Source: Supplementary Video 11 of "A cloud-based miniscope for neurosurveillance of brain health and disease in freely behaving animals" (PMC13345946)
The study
The authors build CloudScope, a head-mounted, remotely operated miniscope that images neuronal activity and blood-related signals in freely behaving mice for 24 h or longer, and use it in healthy, seizure and brain tumor mice.

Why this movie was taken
It is a dashboard of one C57BL/6J mouse (M2) in the seizure model. The GABA-A antagonist PTZ (40 mg/kg, i.p.) was given about 2–3 h into imaging. Top row, left to right: behavior camera; NeuACT (green, z-score of GCaMP6s calcium fluorescence, virally delivered, corrected for blood absorption); ΔHbT (gray, change in total hemoglobin, a proxy for blood volume); HbSat (color, intravascular oxygen saturation, %); CBF (color, blood flow from laser speckle). The cortical window is about 3 mm wide. Below: 24-h traces of behavior (MM minimally mobile, INT intermediate, R running) and the four signals. Red lines labeled SZ are the authors' event marks. Raw images were taken about every 5 s; the clock is printed. Scale bars 500 µm. CBF and HbSat maps are denoised.

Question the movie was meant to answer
How do neuronal activity, blood signals and behavior vary over a day in which a seizure is induced?

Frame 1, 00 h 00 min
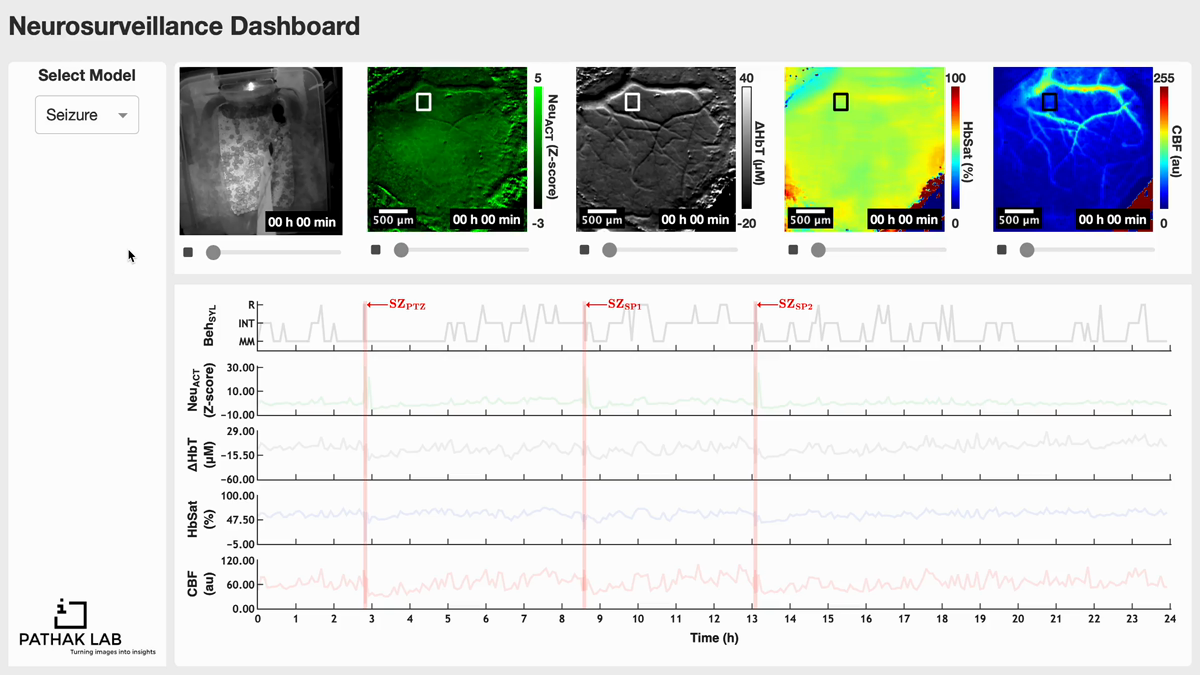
The mouse's cortex is at its pre-drug baseline, with neurons, vessels and blood oxygen all working within an ordinary range. Excitatory neurons drive one another through recurrent synapses, while interneurons releasing GABA onto GABA-A receptors keep that excitation local and brief. Active neurons admit calcium, which GCaMP6s reports. Through neurovascular coupling, they and neighbouring astrocytes normally dilate arterioles, so that flow and blood volume rise and oxygen delivery outpaces use. PTZ will block GABA-A receptors, testing what happens when inhibition fails and whether the blood supply can match the demand; two later marks, SP1 and SP2, probably denote spontaneous seizures.

For now, neuronal activity is modest and diffuse, slightly stronger in the middle of the window, with no intense focus. Blood flows fastest through the large surface vessel along one margin and its branches, while the capillary-fed tissue between them gives a low flow signal. Hemoglobin saturation is fairly even at mid-scale, roughly 50–60%, as expected where venous and capillary blood weigh heavily. The paired light and dark vessel edges in ΔHbT probably reflect slight misalignment, so they are not evidence of dilation. The behavior trace begins at minimally mobile, consistent with a resting animal.

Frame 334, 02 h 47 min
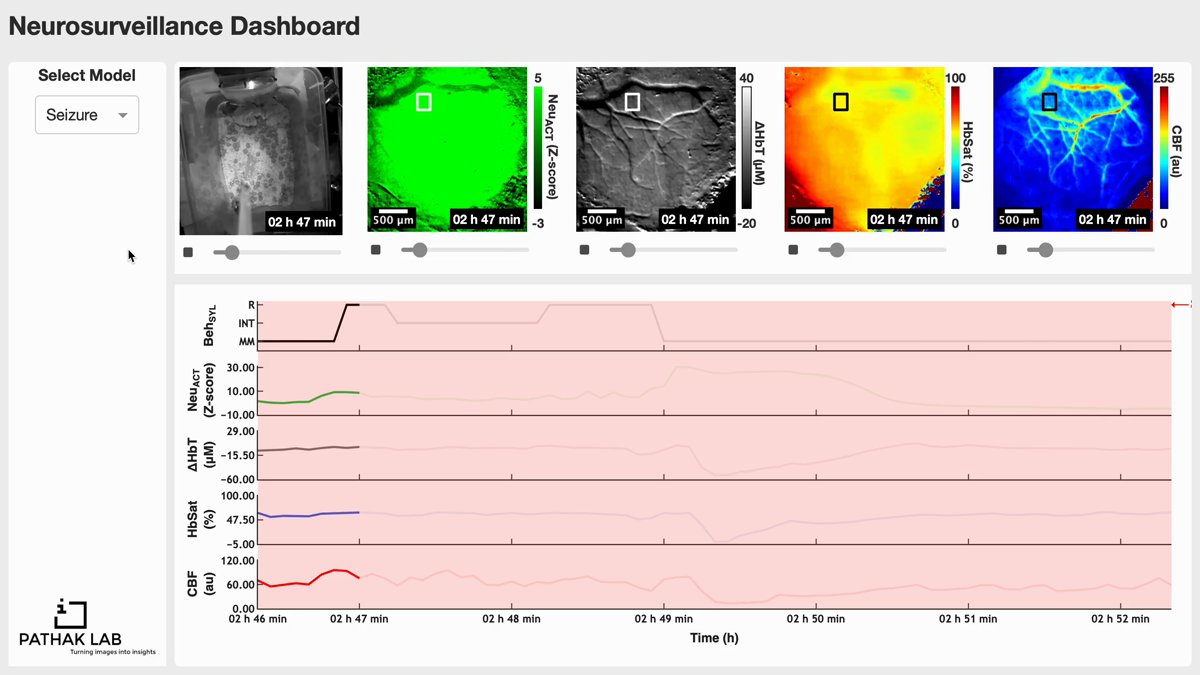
Over the first hours the cortex stayed in its ordinary range, with flow and activity rising together around a running bout near 1 h 40 min. Within the expanded seizure window, cortical neurons now become abnormally active across nearly the whole field: mean NeuACT climbs from about 1 to 9 in roughly 10 s, exceeding the map's limit, so any focus would be hidden. PTZ's block of GABA-A receptors probably lets recurrent excitation spread. Running also excites cortex through arousal, but activity begins rising just before the mouse is scored as running, so movement alone is a less likely cause.

The vessels still keep up. CBF jumps from about 60 to 95 alongside activity, then eases to about 76, while HbSat drifts upward, so supply is meeting demand, as in intact neurovascular coupling. ΔHbT rises only slightly. This looks like a pre-seizure surge: the pale upcoming trace places the larger discharge near 2 h 49 min.

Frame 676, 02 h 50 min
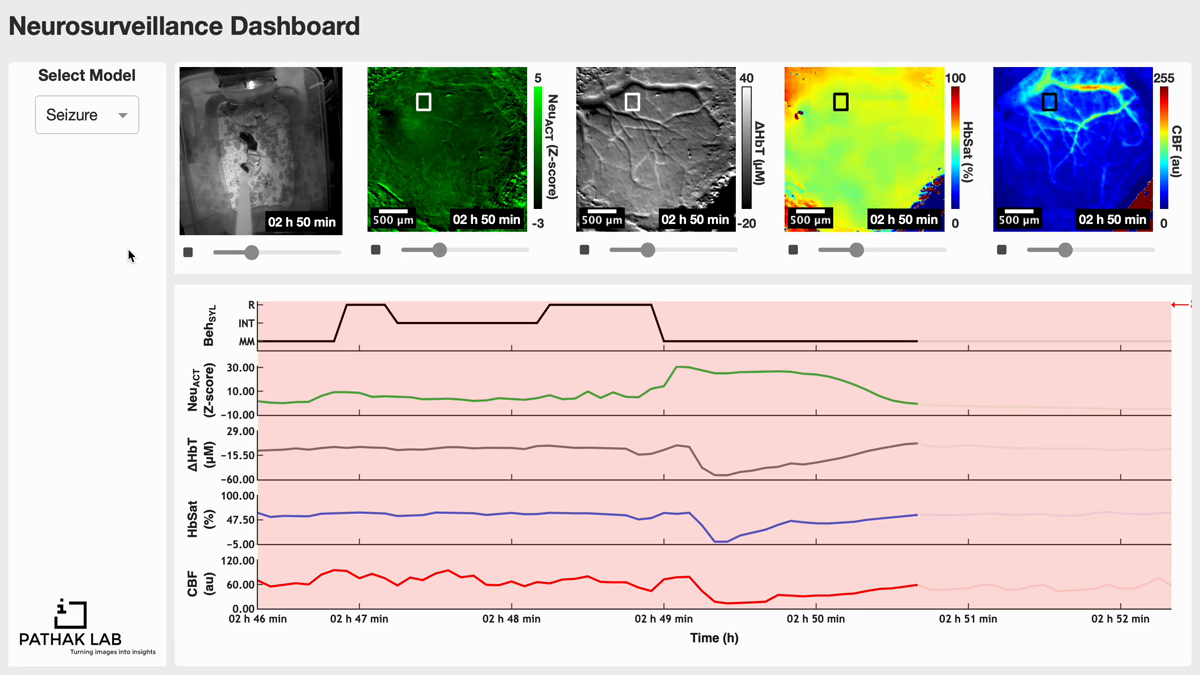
The cortex enters its major discharge, and its blood supply fails. From about 2 h 48 min 50 s NeuACT climbs, fills the field and peaks near 30 within about 15 s. Loss of GABA-A inhibition probably lets recurrent firing recruit the tissue this fast. CBF first rises to about 80, then falls to roughly 15 within about 15 s. ΔHbT drops toward −50 and HbSat toward zero while NeuACT stays high, so demand outlasts supply.

The collapse travels. Blood volume and saturation fail first on the side opposite the marked box, and a sharp edge then sweeps to the box's side in about 10–15 s, near 9 mm/min. Apnea or a fall in blood pressure could deepen the shortfall but would not draw a moving edge. A spreading depolarization fits better: it travels at 3–9 mm/min [PMC13607438] and can constrict arterioles behind it. NeuACT exceeds the map's limit, so the matching neuronal wave is hidden here, but neurons later fall silent in the same order, last around the box.

The mouse is scored running until just before 2 h 49 min and minimally mobile as the discharge peaks; that score does not rule out convulsing in place. HbSat partly recovers first, while flow and volume lag. By the end NeuACT is near zero, and blood volume and saturation are near pre-seizure levels, with flow slightly lower.

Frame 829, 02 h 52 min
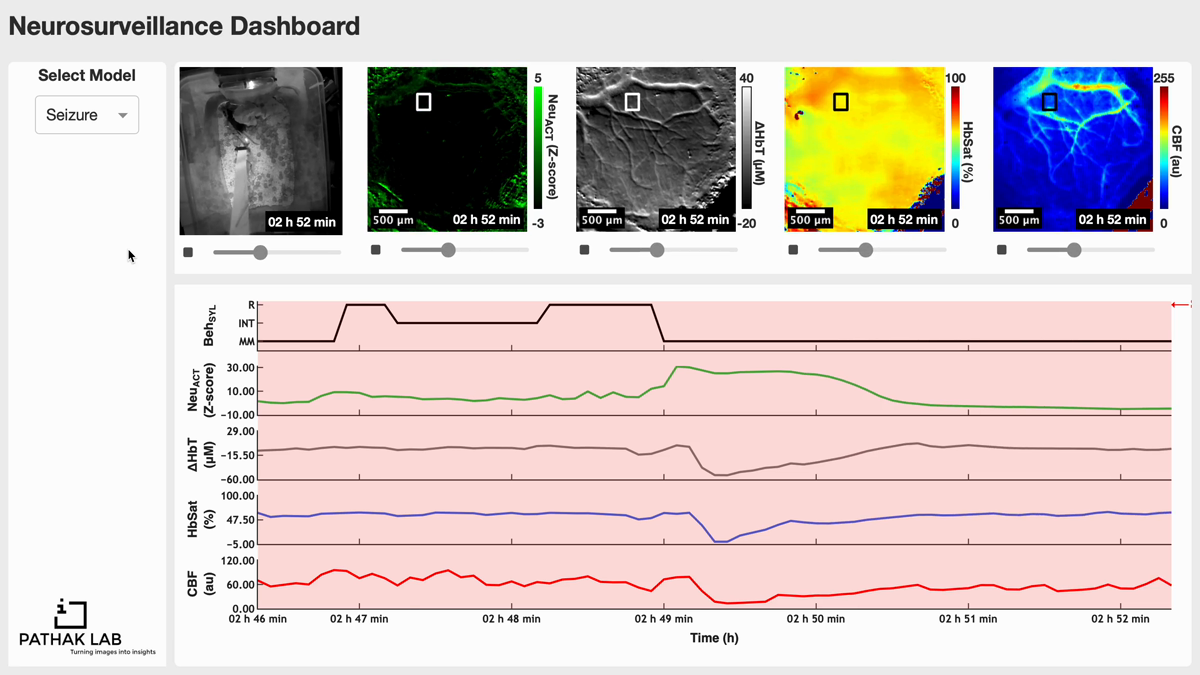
The cortex enters post-seizure depression: its neurons are now quieter than before the discharge, although blood supply has largely returned. Mean NeuACT passes through zero and settles slowly to about −4 to −5, and the darkening spans nearly the whole window, as expected if the tissue recruited together now falls silent together. Likely brakes include calcium-activated potassium currents, sodium-pump hyperpolarization and adenosine; depression following a spreading depolarization would also fit. Because acidosis dims GCaMP and bleaching is possible, the negative value may not be purely reduced firing.

Blood volume stays near its pre-seizure level. Flow wavers around 45–60, mostly below the pre-seizure 60–75, before a brief rise near the end, so its recovery is incomplete. HbSat nevertheless climbs to about 60–65%, its earlier level, with the tissue map becoming more oxygenated. Supply now probably exceeds a reduced demand, rather than reflecting excess flow. The mouse remains minimally mobile, consistent with postictal quiet.

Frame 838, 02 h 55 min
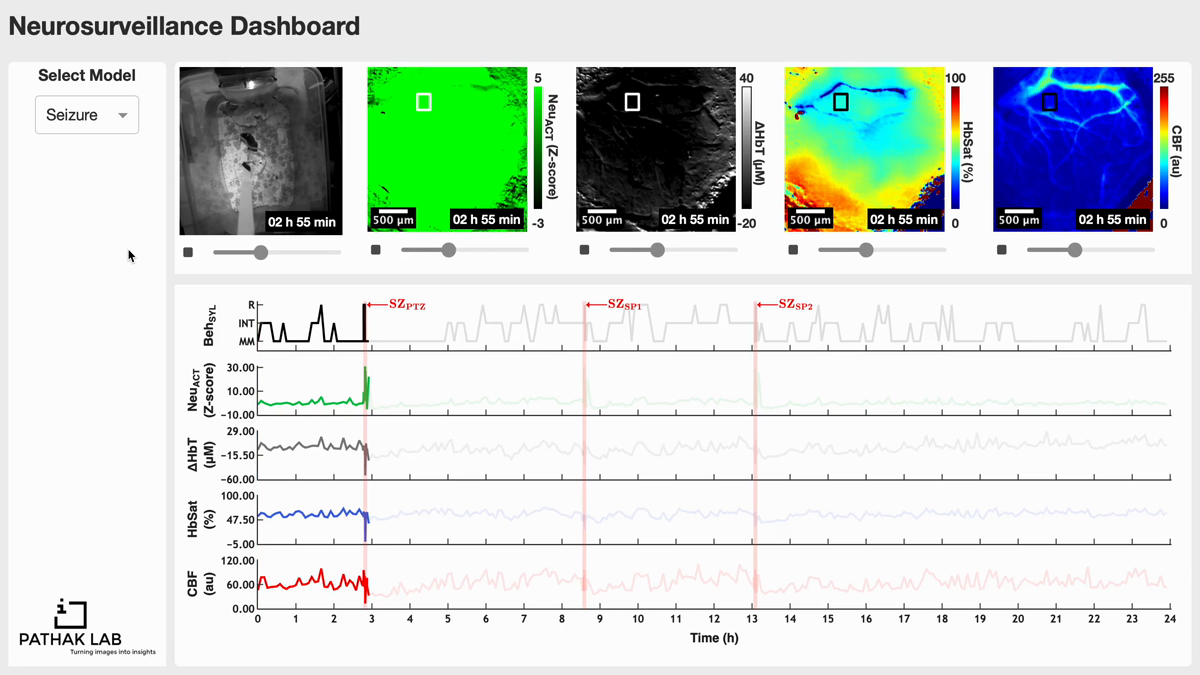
Nothing here shows the cortex leaving its post-seizure depression. The panels stamped 2 h 55 min appear to show a widespread calcium surge, but every one of them, including the camera view of the mouse, repeats the state at about 2 h 50 min. The peak of about 22 now drawn on the 24-h trace likewise equals mean NeuACT at that moment. The dashboard has left its expanded window and rejoined the 5-min series at a sample from inside the seizure, so this is the late first discharge shown again, and the true state at 2 h 55 min goes unseen.

Read as that earlier moment, the maps show how uneven the mismatch had become about a minute after recruitment. Neurons across nearly the whole window still exceed the map's limit, tissue blood volume is low, and small branches have lost flow while the large surface vessels keep some. Saturation is lowest along a major surface vessel, possibly a draining vein carrying heavily extracted blood, while the far margin stays well oxygenated. That gradient suggests local flow and extraction matter.

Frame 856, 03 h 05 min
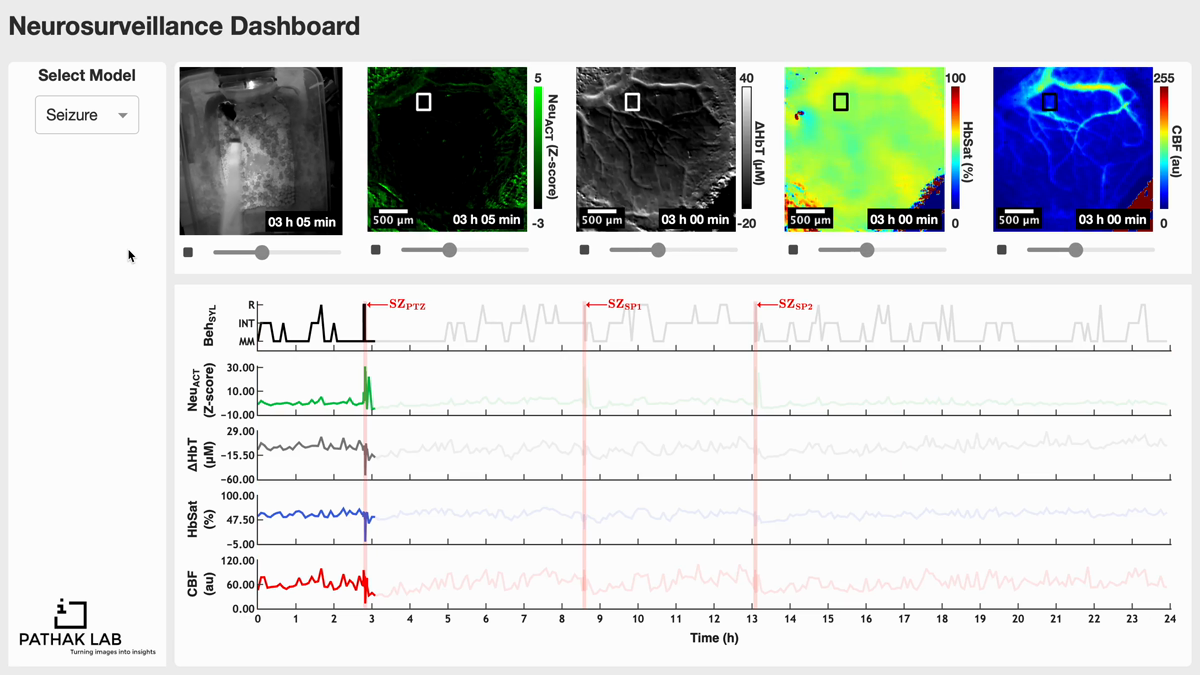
The cortex is still silent, and its arteries now probably hold flow below baseline. Mean NeuACT sits near −4 to −5 and nearly the whole window is dark, continuing the depression seen at 2 h 52 min. The brakes are probably the same, with GCaMP dimming still a caveat.

What has changed is the blood supply. Mean CBF has sunk to about 35, below the 45–60 of ten minutes earlier, and ΔHbT from about −4 to near −18, with large surface vessels better filled than the tissue between them. HbSat is lower too, at about 50–55%, but nearly uniform (vascular maps are stamped 3 h 00 min). Quiet neurons probably use less oxygen, which may keep saturation from falling further.

Flow had largely returned before it fell again, so this looks like a second, slower constriction rather than a remnant of the first. That matches other mouse work, where a rapid constriction at seizure onset is followed by a prolonged arteriolar one that blocking COX-2 prevents [PMC7566700]. Lasting low flow after spreading depolarization, or low blood pressure, could also contribute. The mouse remains minimally mobile.

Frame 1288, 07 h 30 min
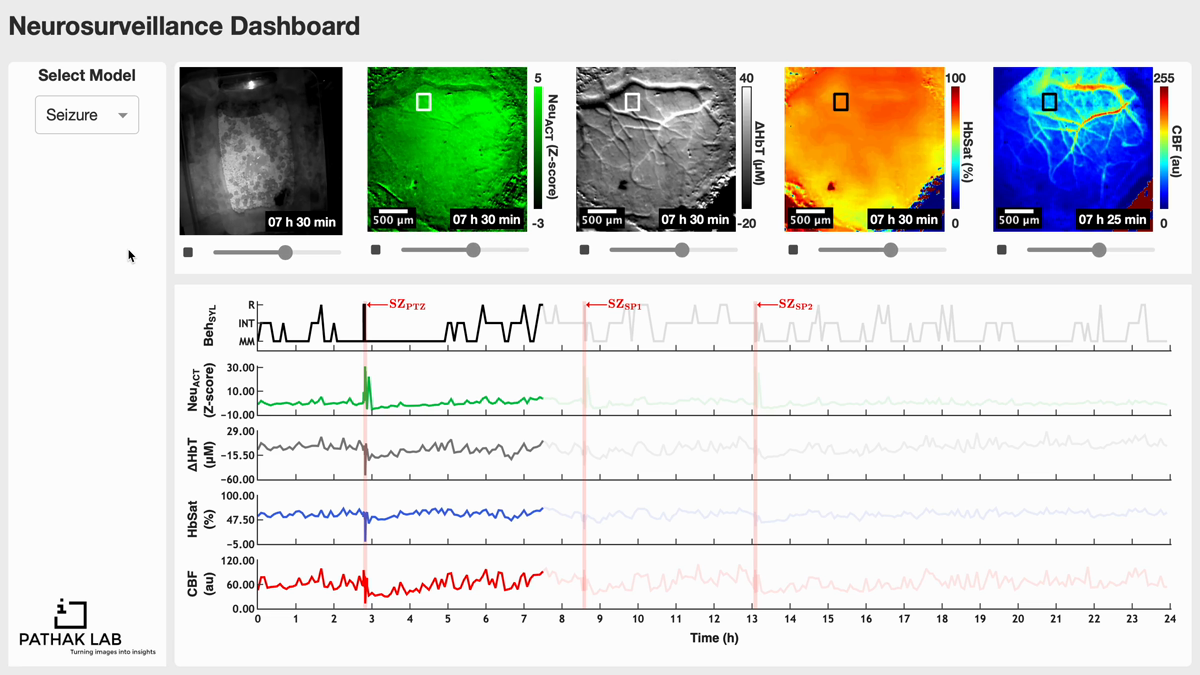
The cortex climbs out of post-seizure depression over about two hours, and the link between activity, blood supply and behavior returns. The first sign is brief: near 3 h 45 min neurons brighten broadly and flow, blood volume and HbSat rise together, although the mouse is scored minimally mobile. Neurons and flow then sink again, but oxygenation stays ample: around 4 h HbSat is 61–67% with CBF only 40–50 and low blood volume, consistent with reduced oxygen use. Mean NeuACT and CBF drift back toward pre-drug levels by about 5 h, when the mouse first leaves the minimally mobile state. PTZ clearance, ion-gradient restoration and fading vasoconstriction probably all contribute. Stillness alone does not explain the low flow, since CBF was higher during pre-drug rest.

Running near 6 h and 7 h 30 min now accompanies broad NeuACT increases, with CBF near 90 and HbSat around 70–75%. Between these bouts, near 6 h 45 min, all four signals are lower together. Arousal, probably through noradrenaline and acetylcholine, excites neurons while local dilation and perhaps higher cardiac output raise supply. Activity reaches only about 5, far below the seizure peak near 30, and delivery again outpaces use. These surges resemble normal running responses; nothing here clearly warns of SP1.

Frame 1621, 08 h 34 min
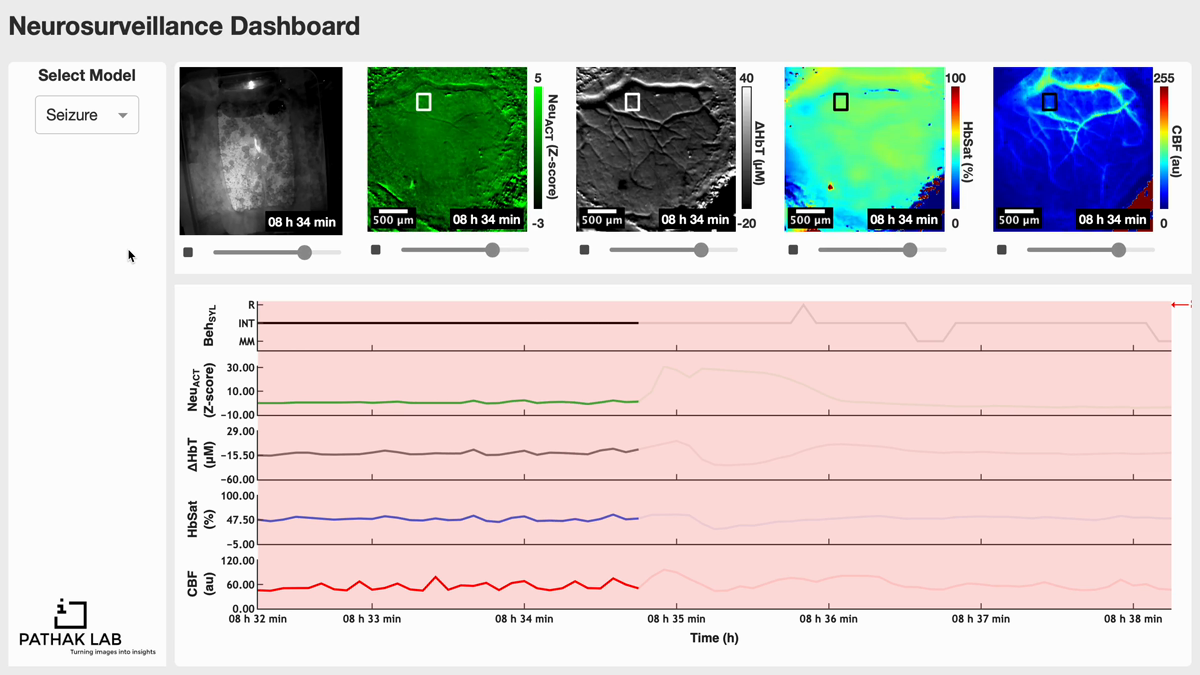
The cortex settles back from its running-related surge into ordinary awake activity, and the tissue minutes before the SP1 mark looks unremarkable. Between 07 h 30 min and 08 h 32 min, mean NeuACT falls from about 5 to 1, CBF from about 90 to 50 and HbSat from about 70% to 48%, as less aroused neurons need less flow and oxygen delivery loses its surplus.

Within the expanded window, small CBF rises recur every 15–20 s, some with slight rises in NeuACT, blood volume and HbSat. These probably reflect brief activity plus arteriolar vasomotion, though 5 s sampling could alias faster rhythms. The late NeuACT ripples are too small to call preictal.

The mouse stays scored intermediate, and no focus stands out. The pale trace places the NeuACT surge only seconds away, so unlike the PTZ event there is no large surge a minute or two ahead. The transition is probably abrupt, or begins deeper or outside the window. Lingering PTZ or altered excitability after the first seizure could prime it.

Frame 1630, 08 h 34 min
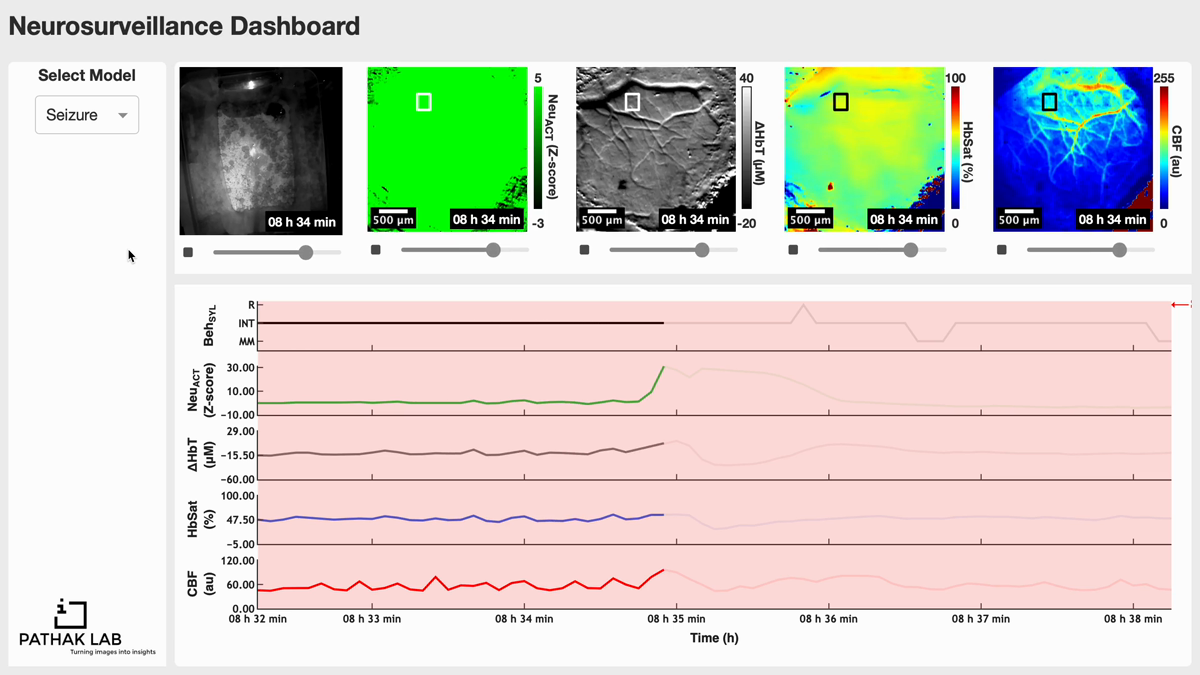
The cortex breaks into a second seizure-scale discharge, about six hours after PTZ was given. Mean NeuACT rises from about 1 to 9 and then 30 across two successive samples, matching the first peak and far exceeding the roughly 5 seen with running, while the mouse stays scored intermediate. Neurons in the middle of the window pass the map's limit first; one vessel-bearing margin lags by a sample, though blood overlying the tissue may contribute to that lag. Spreading depolarization, known to travel at a few mm/min, would need tens of seconds to cross this window, so recruitment within about 10 s favors fast synaptic spread, probably through locally failing inhibition, or near-simultaneous drive from elsewhere.

Supply initially keeps pace: CBF climbs from about 50 to 97, with flow brightening in small branches, ΔHbT rises, and HbSat gains to about 57%, then holds. Arterioles are probably dilating, so neurovascular coupling works at onset, and hypoperfusion does not precede the discharge.

